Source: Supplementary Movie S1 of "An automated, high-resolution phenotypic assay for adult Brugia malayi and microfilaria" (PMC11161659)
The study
The authors write software, BrugiaTracker, that measures movement and body shape of the parasitic nematode Brugia malayi in recorded videos. Adult worms are filmed in anthelmintic drugs; microfilariae (mf, the larval stage) are filmed one at a time without drug.

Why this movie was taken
It is one of five example outputs of the mf tracking. The mf were released from excised heads of infected Aedes aegypti mosquitoes onto glass slides coated with agarose gel. Single panel, transmitted-light view, no fluorescent marker. The coloured lines are drawn by the software: cyan outline, the detected worm boundary; yellow line, the midline skeleton (built from 74 key points); blue circle, head; red circle, tail. The printed label is the frame number (1 to 945), not a time. The frame rate and scale for mf movies are not stated; about half of the frames appear to be duplicates.

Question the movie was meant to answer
How do the body shape and position of a single untreated microfilaria change over time, and how well does the software follow its boundary, midline, head and tail?

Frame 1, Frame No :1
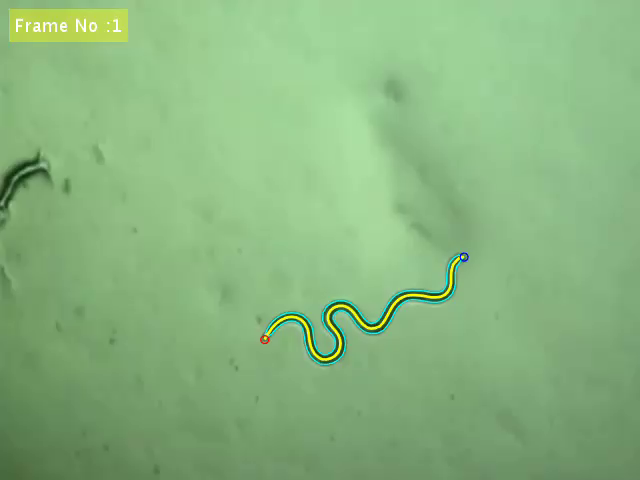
The system is a single larva of *Brugia malayi*, here an untreated microfilaria on agarose. A nematode this slender has only longitudinal body-wall muscle, which works against a pressurised body cavity and an elastic cuticle. When the muscle on one side shortens, the body bends instead of simply collapsing. In better-studied nematodes, cholinergic motor neurons excite one side while GABAergic neurons relax the other, so bends alternate dorsally and ventrally and travel along the body. Whether such waves drive the animal forward depends on grip. On a wet gel they may produce crawling, or only thrashing in place. The movie will test this by following the animal's posture and position without drug, a baseline for a worm whose neuromuscular system is a major anthelmintic target.

Right now the larva holds about six alternating bends, so neighbouring stretches of muscle must be contracted on opposite sides. The bends are tightest in the tail-side half, where one forms a deep U, and shallower through the middle toward the head. This uneven curvature suggests active, locally controlled muscle rather than a limp body, though one frame cannot show whether the bends are travelling, or in which direction. No part of the body crosses another, so the outline and midline follow it cleanly between head and tail.

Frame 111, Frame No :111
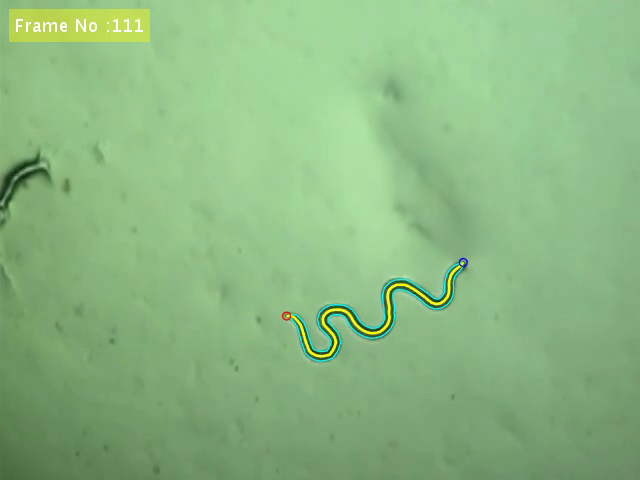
The larva first slides forward and then stalls at the rear while its head begins to withdraw, so the interval brings almost no net travel. Over about the first 75 to 90 frames, the tail draws forward along roughly the track its own body had laid down, so the last arch beside it is nearly used up, while the deep U and the next crest stay almost in place on the gel. Relative to the body, those bends have therefore shifted tailward, the pattern that drives forward crawling in other nematodes. The gel probably holds these curves against sideways slip while the body slides through them.

The head does not keep the gain. It weaves, hooks over to one side by midway and reaches out to its furthest point, then withdraws close to its starting point while the tail stays still. The shallow bends between mid-body and head deepen, taking up length first fed from behind and later returned from the front, and head and tail end closer together. The hook is probably a search movement or a failed bend. The midline kinks near the head, so fine curvature there is less reliable.

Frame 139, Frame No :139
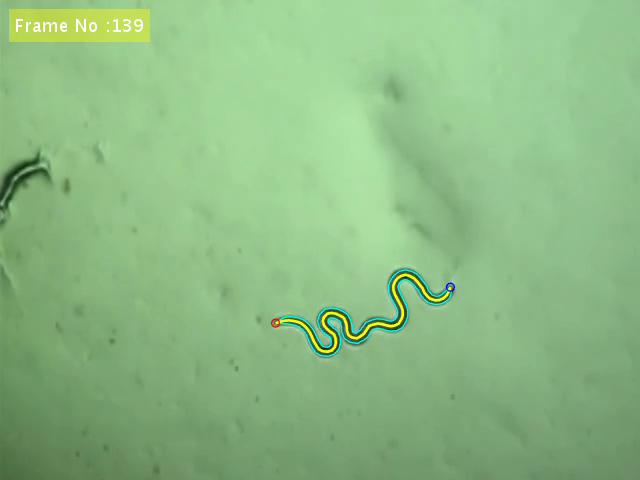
The larva has switched from forward sliding to backing up. Its head retreats steadily along the curve its own neck had occupied, nearly using up the last straight stretch, while the tail pushes outward and starts a new bend. The trough behind the head and the deep U near the tail hold roughly their places on the gel, so relative to the body these bends now shift headward, the reverse of before. In *C. elegans*, separate command interneurons and motor neuron classes drive reversal; a similar switch is plausible here. The head withdrawal seen earlier was probably its beginning.

The body does not back up as a unit. The broad mid-body trough flattens, then splits into two with a small crest between, and the neighbouring tail-side bend tightens. The front half is probably feeding length back faster than the tail clears it. The new crest could be passive buckling or a fresh muscle contraction; shape alone cannot decide.

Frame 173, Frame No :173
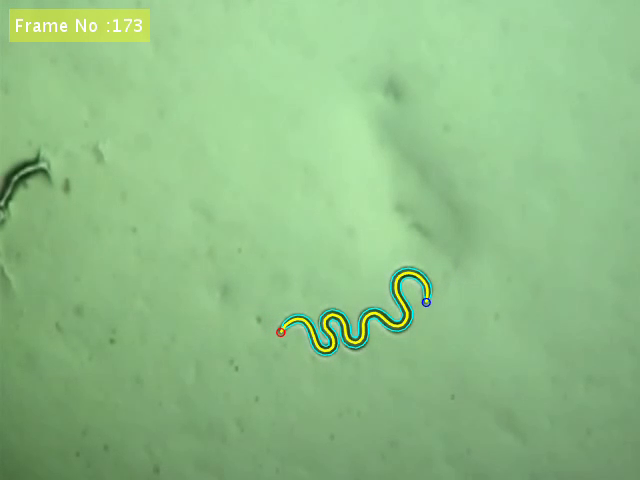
The larva finishes its reversal and then stalls. The head keeps sliding back along its own track until the trough behind it is used up and the front is briefly straight. Retreat then slows sharply, and the head curls inward, extending the large crest into a hook. In *C. elegans*, deep head bends often end reversals before a change of heading. That is possible here, but nothing yet shows a turn.

The tail gains little ground while the head backs up, so most of the withdrawn length is packed into bends and the two ends draw closer. The small mid-body crest grows into a full, rounded bend beside a deeper trough. This favours active muscle contraction over simple buckling, though compression from the front could still contribute. The tail tip swings sideways, its arch deepens, and it finally draws in slightly, perhaps the start of forward motion. Midway, crowded tail-side bends almost touch and the midline kinks, so local curvature there is unreliable.

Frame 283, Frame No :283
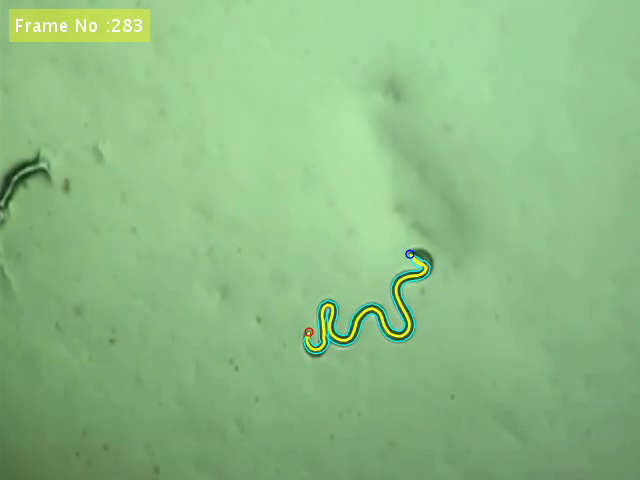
The larva ends its stall by turning its head and resuming forward sliding, which supports the earlier suggestion that the slight tail draw-in was a restart. The two ends do not restart together. The tail slides in first, then pauses while the head, after a slight reach forward, pulls back along the front crest and shrinks it, a brief retreat of the front alone. The head then quickly opens its hook, swings outward and curls to the opposite side. Anterior muscle activity has therefore probably switched sides, placing a new bend ahead of the old crest, which flattens into a shoulder. This now looks like the reorientation left open before, though whether the body will follow the new heading is not yet clear.

The tail then moves on again, uses up its outer arch and slides down its own track into the U. The U and the next crest stay almost in place on the gel, so these bends again shift tailward relative to the body. Head and tail remain close together because the path is still tightly folded. At the end, dark head tissue lies outside the traced outline, and the tail-side folds touch, so curvature is unreliable at both.

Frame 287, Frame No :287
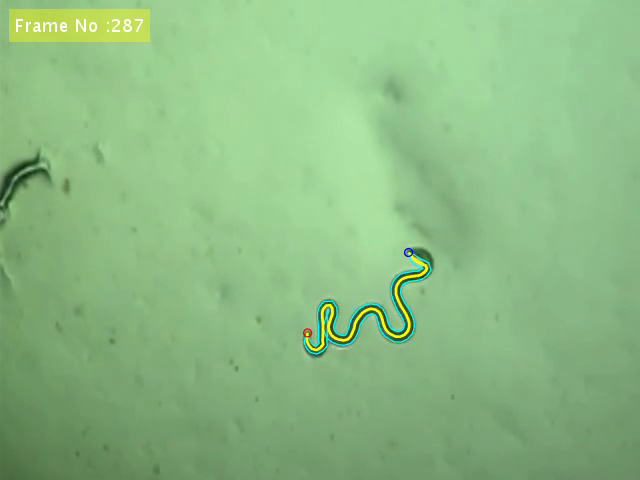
The larva keeps its newly turned posture with almost no change, so these few frames are best read as a brief continuation of slow forward sliding. The head tip creeps slightly further along its curl, and the tail slips a little down its own track toward the U. Both shifts are close to the tracking noise, but they run the same way throughout and fit forward motion. The bends between stay fixed on the gel, so the alternating pattern of muscle contraction is probably being held, with no new wave visible yet.

The dark, curved neck still bulges outside the traced outline, while the midline cuts straight across the inside of the curl. The tracker therefore probably makes the anterior bend look sharper and shorter than it really is. Whether the body will follow the new heading remains open.

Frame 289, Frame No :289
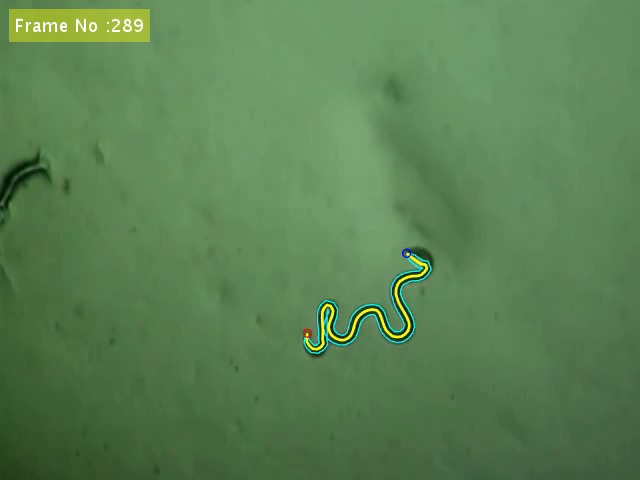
The larva holds its posture over these two frames, with no new bend and no sign of a reversal. Its head marker shifts slightly further along the curl, by no more than tracking noise, and its tail marker does not measurably move. This interval alone therefore shows neither progress nor retreat. The bends between stay in place on the gel, so the same alternating muscle contractions are probably still being held.

The whole field darkens abruptly, the empty gel along with the worm, so this is a lamp or camera exposure change and not a change in the larva's tissue. The larva shows no immediate startle or withdrawal, but two frames are too few to rule out a later response, and a camera adjustment would give it nothing to sense. The dark neck still lies outside the outline, so the anterior bend remains poorly measured.

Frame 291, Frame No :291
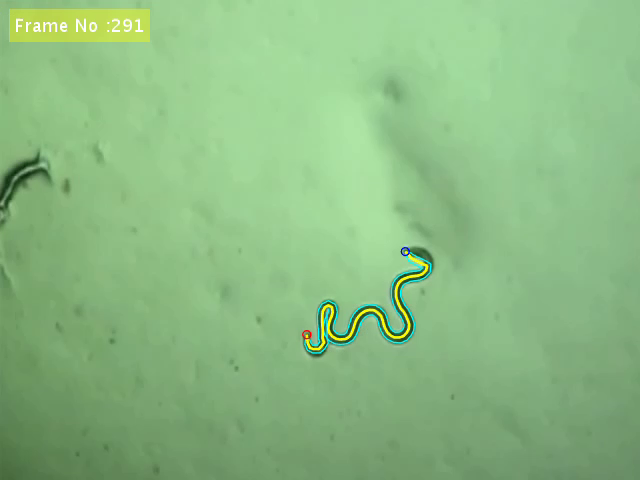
The larva holds the same posture over these two frames, with no new bend, reversal or flinch. Its head marker edges a little further along the curl and its tail marker slips slightly toward the U. Each shift is within tracking noise, so this interval alone does not show movement, but the direction again agrees with slow forward creep. The bends between head and tail stay in place on the gel, so the muscles are probably still holding their alternating pattern of contraction.

The whole field brightens again, gel and worm together, so the earlier darkening was a brief illumination or exposure flicker and says nothing about the larva's physiology. No response accompanies the recovery either, though so short a window cannot test light sensitivity. The traced midline still takes a shortcut inside the dark, arched neck, so the head's real bend is rounder than measured, and its new heading remains untested by the body.

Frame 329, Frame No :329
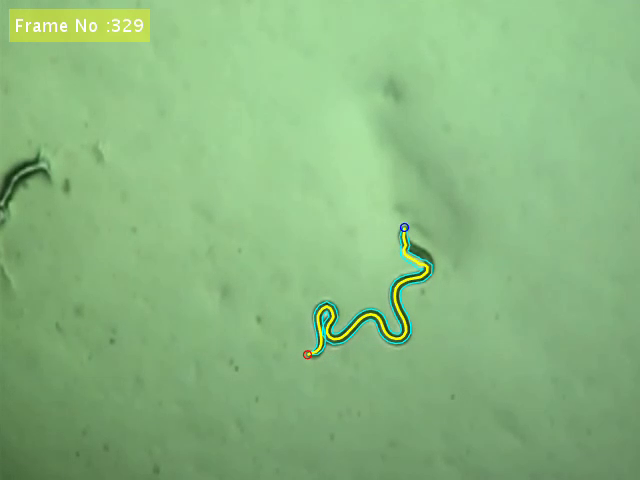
The larva is now clearly crawling forward, and its head has started the next half-wave. The head extends past its curl and bends back the other way, quickly at first and then slowly, while the curl stays almost in place on the gel as a neck bend. Anterior muscle activity has therefore probably switched sides again. The turn I called a reorientation now looks at least partly like an ordinary forward undulation, since the head did not keep curling that way.

The tail slides steadily down its own track and through most of the U, whose remaining bend is nearly used up. Bends are thus added at the head and lost at the tail, as expected of waves passing tailward along the body. The ends also move apart as the folded path unwinds. The crest beside the tail rounds into a loop and the mid-body slopes relax slightly, so the body does not follow its track perfectly. The midline still cuts inside the dark neck, and the touching tail-side folds blur local curvature.

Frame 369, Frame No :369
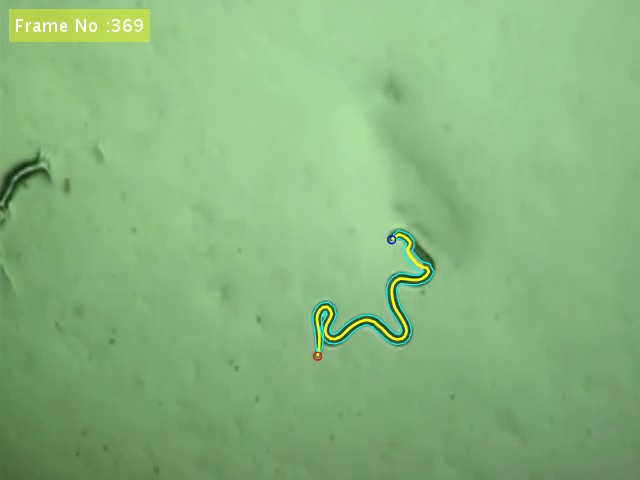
The larva's forward crawl slows, and its head turns back to the side of its earlier curl. The head first reaches out slightly, then swings across quickly and finally hooks inward and back, while the neck behind it straightens. Anterior muscle activity has probably switched sides again before the opposite bend could spread backward. The half-wave I described last time was therefore short-lived, closer to a head sweep than a new body wave. In *C. elegans*, such sweeps can explore or steer, but no change in body heading is visible here.

The tail swings inward as the last of the U straightens, but makes little progress along its track, and the loop ahead of it stays put. The mid-body crest lowers and broadens, probably through local muscle relaxation or stretching of the folded body, so posture changes more than position. The midline still kinks inside the dark neck, exaggerating curvature there.

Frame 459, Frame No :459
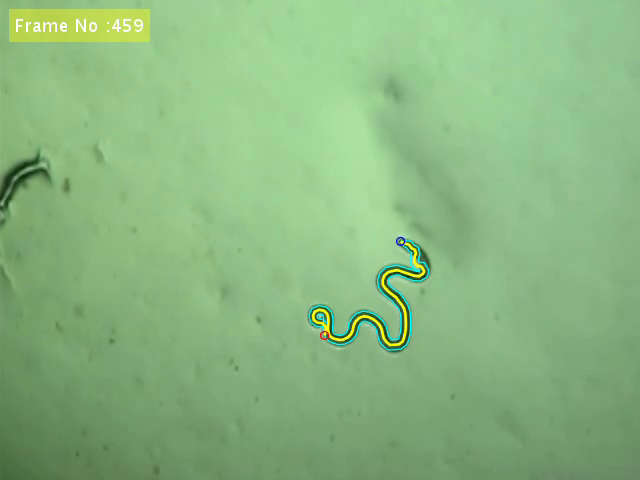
The larva gains no ground here, and by the end its front and middle are backing up. The tail moves first, swinging in quickly until it touches the neighbouring trough and then nearly stopping, while the loop beside it tightens into a small ring. The head curls further inward, opens and reaches outward to nearly straight, then withdraws. This is another brief head sweep that does not become a body wave.

As the head withdraws, the dark neck shortens, and the bends from neck to mid-body all lie closer to the head along the body, by roughly 6 to 8% of its length. A reversal has therefore begun in front of the rear. The tail does not push outward, so the front is probably backing against a rear that stays put, and the withdrawn length goes into the bends between: the mid-body crest narrows and the troughs on both sides of it deepen. Local muscle contraction and compression from the front could both deepen them.

With the tail against the body, its true tip and the ring's curvature are uncertain; the midline also still cuts inside the neck.

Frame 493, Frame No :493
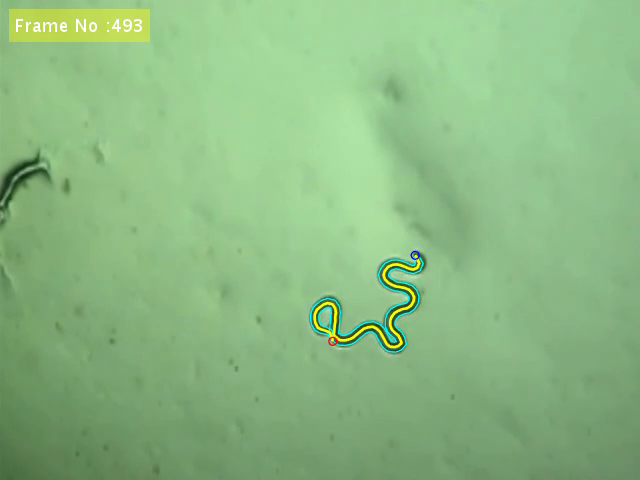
The larva is now backing up, and this time the reversal reaches its rear. The head withdraws steadily along its own neck curve until little of the dark neck remains, while the bend just behind it stays nearly in place on the gel, so bends again shift headward relative to the body. At the other end the small ring opens into a large loop and the tail tip slips further along the adjoining body. My earlier reading, that the front was backing against a rear that stays put, therefore held only briefly.

The long slope ahead of the mid-body bows early, then folds into a new pair of opposite bends, as the tail-side crest and trough flatten. Length is probably arriving from the front faster than the rear clears it. The rounded, progressive growth suggests local muscle contraction, but buckling under compression remains possible.

The trough's arms now nearly touch and the tail meets the body, so curvature and the true tail tip are uncertain there.

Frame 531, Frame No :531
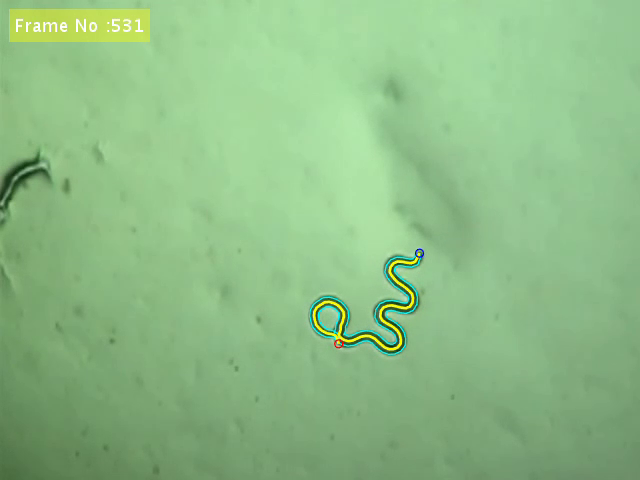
The larva's reversal continues at both ends, more slowly in front. The tail slips further along the adjoining body and its loop swells into a nearly round ring, as the neighbouring crest flattens. Length is therefore passing tailward into the loop, with the tail leading.

The head tip hardly moves, yet the bend behind it shallows and the next bend, which stays in place on the gel, comes to lie closer to the head along the body. The front is therefore still drawing back, its retreat hidden by the straightening neck. Ahead of the mid-body, the recently formed bend deepens steadily into a full curve while the U beside it opens and rounds. The stretch between them gains about as much length as the front gives up, so this fold is probably storing withdrawn body. Local muscle contraction could shape it, and buckling under compression remains possible.

The head holds its hook for most of the interval, then opens it quickly outward and lifts slightly. Anterior muscle on the hooked side has probably relaxed, or the opposite side contracted. This could be another sweep or the end of the reversal; no forward slide has begun. The U's arms are now clearly separated, but tail contact still makes the true tip uncertain.

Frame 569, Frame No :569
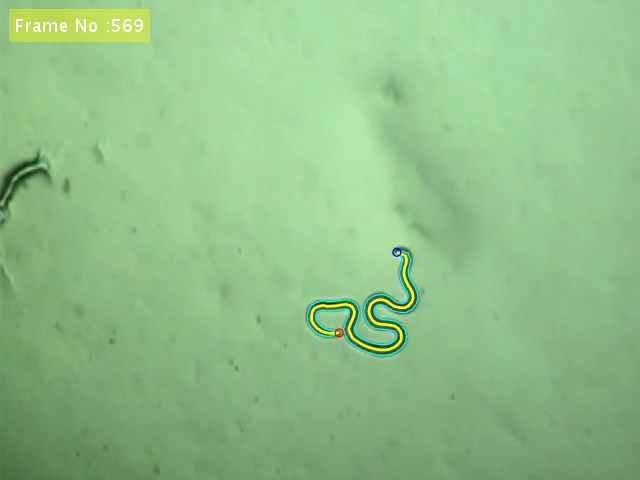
The larva completes its head sweep by switching the head to the opposite side, while the front finishes its retreat; no forward slide has begun. The head lifts, crosses quickly midway, briefly straightens, then hooks over again. Anterior muscle activity has probably changed sides. Behind it, the former neck bend steadily straightens, while the next bend stays nearly fixed on the gel and the mid-body curve swells into a full S. For the first half to two-thirds of the interval, the distance from the head to that fixed bend keeps shrinking, so the front is still passing length backward into the S; then the distance holds steady. Active bending could add to this feeding.

At the rear, the small crest disappears into one broad trough, and the round ring flattens into a wider loop, showing muscle activity or strain being redistributed there. The tail tip finally appears free of the adjoining body. It may have drawn back, but because its marker shifts mostly at the end, newly resolved contact could explain this too. Earlier tail slippage is therefore less certain. Dark head tissue still lies outside the outline, so the hook's sharpness is unreliable.

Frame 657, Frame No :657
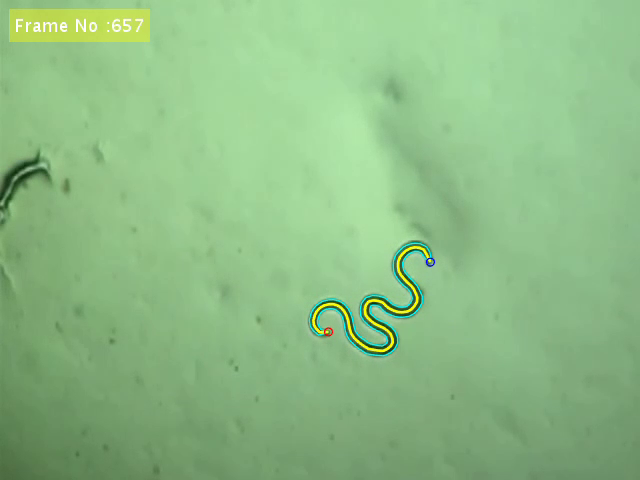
The larva ends its reversal and begins crawling forward again, this time with a head bend that develops into a substantial half-wave. The tail pulls clear of the adjoining body first, drawing in along its own loop while the head is still hooked. The hook then opens, and the head crosses quickly to the opposite side and reaches outward. Anterior muscle activity has probably switched sides, but unlike the brief sweeps, the head keeps extending and curling, leaving a large rounded bend behind it.

The next bend stays nearly fixed on the gel, as expected if the front slides forward past a gripped curve. The tail's later progress is small, while the mid-body folds open and shift slightly. Much of the head's advance therefore probably comes from unfolding stored length, with the rear following only partly. Active relaxation and pull from the front could both open these folds. The outline now follows the head well, making this bend more reliable than the preceding hook.

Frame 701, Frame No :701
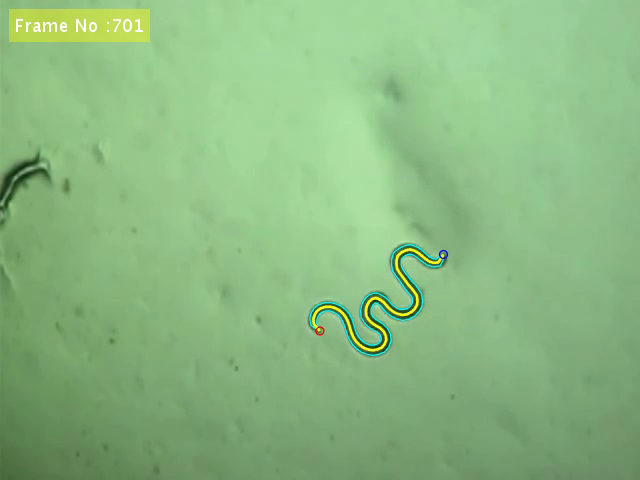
The larva keeps crawling forward and begins the next half-wave. Its head quickly opens the curl left by the last half-wave, reaches outward, pauses, then slowly turns up into a small bend of the opposite sense. Anterior muscle activity has therefore probably switched sides again. Unlike in the brief sweeps, the preceding bend persists as a full crest behind the neck, so two successive half-waves now follow one another as in true undulation.

The tail draws steadily along its own curl, slowing later, so the rear now contributes more clearly than in the last interval. The crest and the deepest mid-body fold also drift slightly tailward on the gel, and the small crest between them narrows. The bends are therefore probably slipping a little while pushing the body forward, so some of the wave's motion is lost as backward slip rather than turned into progress. Local reshaping by muscle could produce part of this drift. The new head bend is still too small to show whether it will travel down the body.

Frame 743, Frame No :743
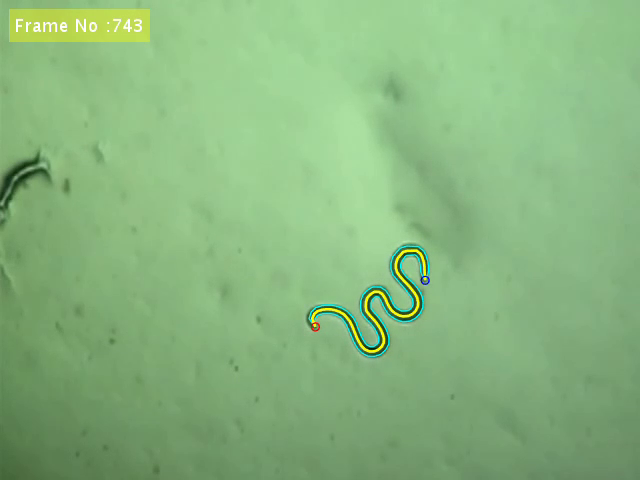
The larva's forward crawl stalls, and the half-wave it had begun at the head is abandoned. The head first straightens its small bend, draws back slightly along its neck, then curls quickly to the opposite side, slowing as the large front crest is extended into a hook. Anterior muscle activity has probably returned to the crest's side before the new bend could spread backward. My reading of two successive half-waves therefore fails: the second was another brief head sweep.

The front crest stays nearly in place on the gel, while the small mid-body crest grows taller and the deep trough beside it narrows. These bends may be taking up length from the slightly retreating front, or local muscle may be tightening them. The tail shifts only slightly and its arch flattens, so the rear neither drives forward nor clearly backs up. A reversal could be starting, but only the head suggests it. Dark tail tissue now lies outside the outline, so tail curvature is uncertain.

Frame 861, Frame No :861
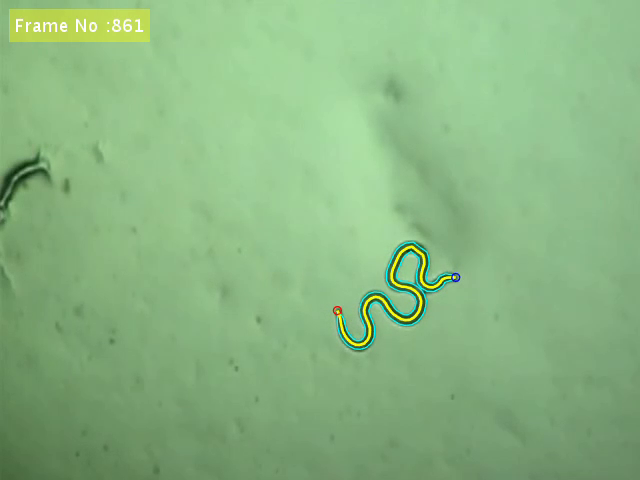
The larva resumes forward crawling instead of the reversal I had thought might be starting, and this time a head bend becomes part of the body wave. The head opens its hook, curls to the opposite side and reaches outward. The front crest stays nearly fixed on the gel, and a new trough persists behind the head. Anterior muscle activity then probably switches sides again, starting a small bend of the other sense.

The tail draws in along its own arch until the arch is used up, then moves down the slope toward the last trough. A half-wave is thus gained in front and lost behind, as expected of tailward-passing waves. The rear trough also drifts tailward, so grip there is imperfect.

At the end the head pulls back and its newest bend flattens, while the tail still creeps forward. The length squeezed between them probably helps deepen the neck trough, which now touches the adjoining body. Active contraction could contribute. The midline kinks in the front crest, so curvature there is unreliable.

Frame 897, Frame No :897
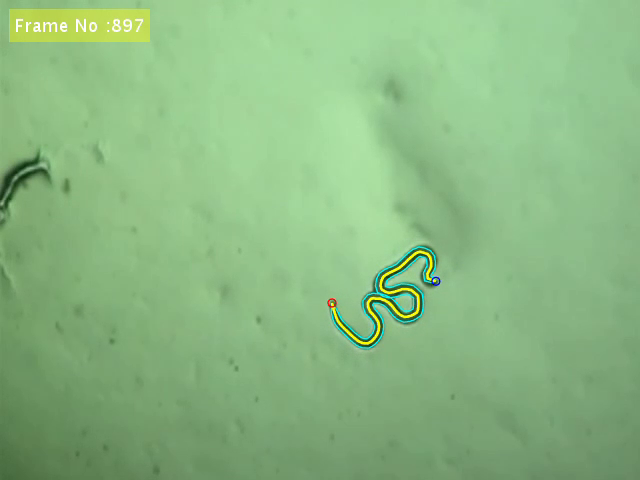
The larva has switched to backing up, which makes the late head pullback in my last note the likely start of this reversal. The head withdraws steadily along its own neck trough until only a small terminal hook is left. Its tip then barely moves, but the stretch of body between tip and front crest keeps shortening, so the retreat has not stopped. The trough I described as part of the body wave is therefore nearly lost again.

The rear follows late: the tail stays almost still at first, then pushes outward as its arch straightens on that side. The front crest and rear trough drift headward on the gel, as expected if the bends push the body backward but slip. The bend behind the front crest instead moves tailward on a lengthening slope, closing the neighbouring deep trough into a loop. Withdrawn length probably accumulates here before the tail clears it, though local muscle contraction could help.

The neck no longer touches the body, but the loop's arms now do, so curvature is less certain there.

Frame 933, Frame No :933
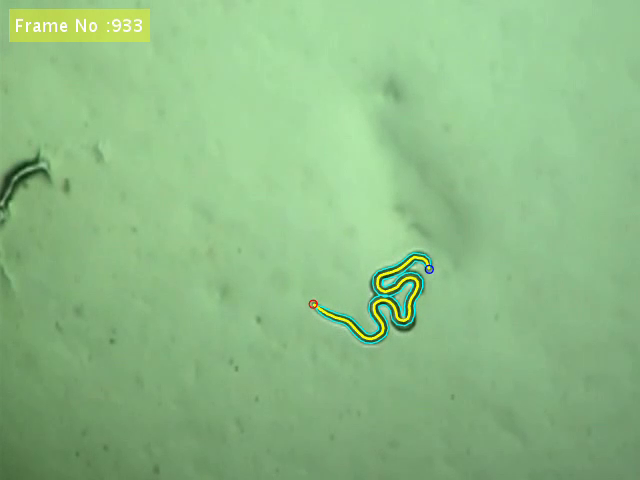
The larva's reversal now involves both ends, with the front withdrawing through almost the whole interval. The tail pushes outward quickly at first, then slowly, and its arm changes from a simple arch to a shallow S. Tail muscle has probably begun a new bend there, the expected starting point for waves that pass headward. The head first straightens its terminal hook with its tip almost in place, which hides part of the retreat, then visibly withdraws around the front crest until little of that side remains.

The rear trough again shifts slightly headward on the gel, so grip is imperfect. The mid-body loop stretches from a round curve into two corners, one rising toward the front slope and the other narrowing. Length drawn back from the front is probably still collecting here, although contraction of separate muscle groups could also shape the corners.

Dark tissue lies outside the outline at the narrow corner, and neighbouring folds nearly touch, so curvature is unreliable there.

